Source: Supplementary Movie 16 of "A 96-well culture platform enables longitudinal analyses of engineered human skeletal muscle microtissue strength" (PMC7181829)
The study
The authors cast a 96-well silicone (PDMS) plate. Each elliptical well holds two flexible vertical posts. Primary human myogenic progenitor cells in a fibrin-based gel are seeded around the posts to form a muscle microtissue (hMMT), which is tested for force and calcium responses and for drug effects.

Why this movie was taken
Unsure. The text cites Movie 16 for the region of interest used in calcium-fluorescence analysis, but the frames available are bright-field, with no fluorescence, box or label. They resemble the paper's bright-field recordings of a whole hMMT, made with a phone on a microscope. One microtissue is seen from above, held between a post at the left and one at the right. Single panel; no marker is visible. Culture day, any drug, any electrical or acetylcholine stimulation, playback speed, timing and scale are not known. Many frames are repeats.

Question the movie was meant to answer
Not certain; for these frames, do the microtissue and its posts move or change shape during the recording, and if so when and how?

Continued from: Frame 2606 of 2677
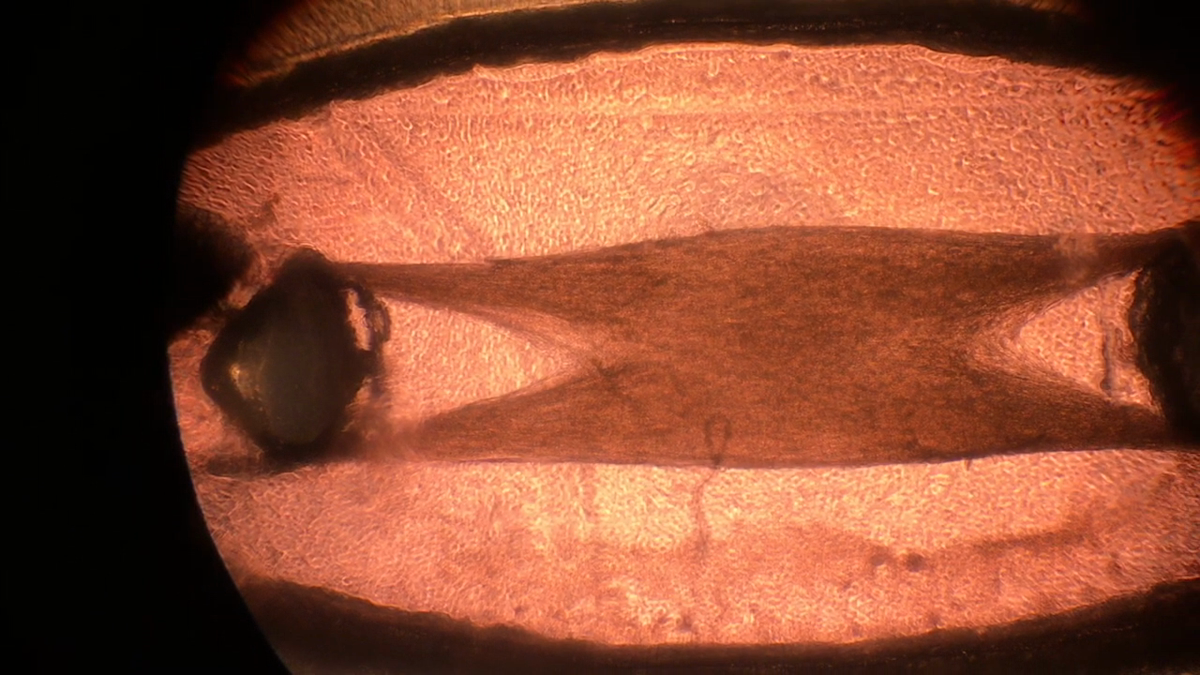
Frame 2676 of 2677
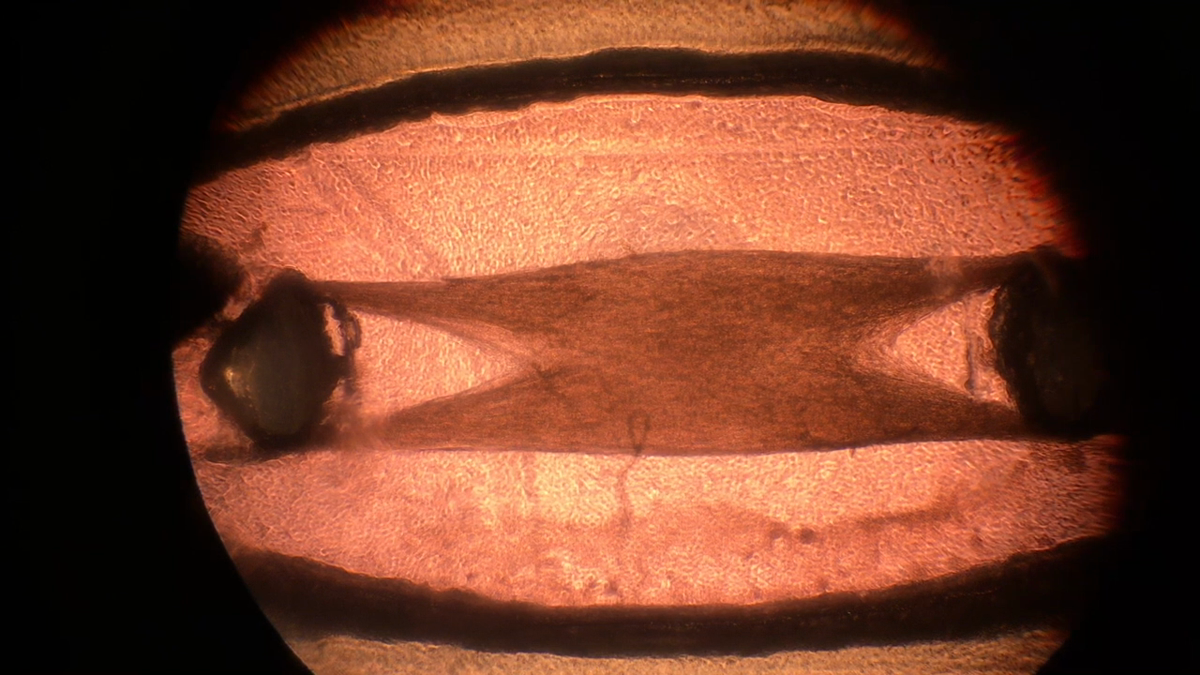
The microtissue ends the recording at rest, with no further contraction. Body width, the distance between the gap apices, the left post's width and the post spacing all shrink by about one-seventh, so this is the last of the zoom-out. From frame 2641 the view is steady and the strand on the lower flank stays a closed loop.

The view now matches the opening one, so start and end can be compared directly. Both posts are back within about 4% of their contraction-time movement; the right post is dim, but its face has returned. The upper left arm, however, still lies about 12% of its excursion toward the centre, and the right arms are also slightly drawn in. Since the posts have recovered, net tension is probably almost unchanged; the arms seem to stay slightly long and the body slightly short. This offset is a little larger than after the first two contractions, so repeated tetani probably leave viscoelastic creep in the arms that needs more time to recover, though slight lasting tone in the body is possible.

Across the movie, the tissue shortens and bulges in tetani that the authors attribute to 20 Hz stimulation, the posts tilt inward, and each contraction is followed by near-complete recovery. The four contractions differ in starting shape and duration, so they are separate events.

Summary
Human myogenic cells have compacted their gel into a band anchored by two arms to each elastic post. Lengthwise streaks suggest aligned myotubes. The authors' title card describes the event as a 20 Hz tetanus. Presumably each stimulus train keeps calcium high and crossbridges cycling; the body then shortens and bulges, the arms pull both posts inward, and calcium reuptake with elastic recoil restores most of the length.

The first contraction starts at about frame 516, peaks near 671, eases from about 690 and has recovered about four-fifths by 791. The second starts at about 1100, peaks by about 1266 to 1296, eases from about 1306 and is nearly over by 1451. In the close view of the left end, the post bends from about 1660, peaks near 1850 and recovers almost fully by about 2000. It bends again from about 2151, peaks near 2355 and is mostly released by 2446. Each plateau tightens slowly before it ends. The contractions differ in starting shape and in time from onset to easing (roughly 175, 205, 200 and 215 frames), so they are separate events and not one clip replayed.

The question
The tissue and both posts do move and change shape, largely reversibly. In the first contraction, seen at fixed magnification, the body widens about 7%, the left arms move about 5.5% of the post spacing and the right arms about 1.3%, while the left post shifts about 3.5% and the dim right post about 2%. The later close views show the core shortening, then the left post tilting, in the regions the captions name for GCaMP6 and force analysis.

The movie answers whether and how clearly, and gives the order and frame of each onset. Frame numbers cannot give real durations or rates, because playback speed is unknown and the footage is edited. The stimulus is named but its on and off times are not marked, and neither calcium nor force is measured.

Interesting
1. The left side moves about four times as far as the right. The left post tilts further, and the longer left arms probably stretch as the stronger body shortens; unequal attachment heights or regional weakness could contribute. I am confident of the asymmetry and moderately confident of the cause. Side views of both posts with strain mapping, followed by myosin and collagen staining, would test it.

2. Recovery is not quite complete. The upper left arm ends about 12% of its excursion short of its opening position, against about 7% soon after the first contraction, although both posts are back within about 4%. The arms probably creep viscoelastically while net tension recovers; lasting tone in the body is an alternative. Confidence is high for the offset and moderate for the cause. Longer rests, or blocking myosin between tetani, would test it.

3. Pale, streaked layers curve around the gap apices (clear at 1036). They may be a thin, matrix-rich rim that carries tension between arms. Confidence is low to moderate. Confocal staining for nuclei, sarcomeric actinin, fibrin and collagen, then cutting the rim, would test this.

4. The lower arm's end near the left post sharpens under load and blurs at rest, while the post's outer tip moves only about a fifth as far as its lower outline. The attachment probably changes depth as the post tilts, so force may depend on the structure tracked. Confidence is moderate. Depth-stack imaging with beads on the post would test it.

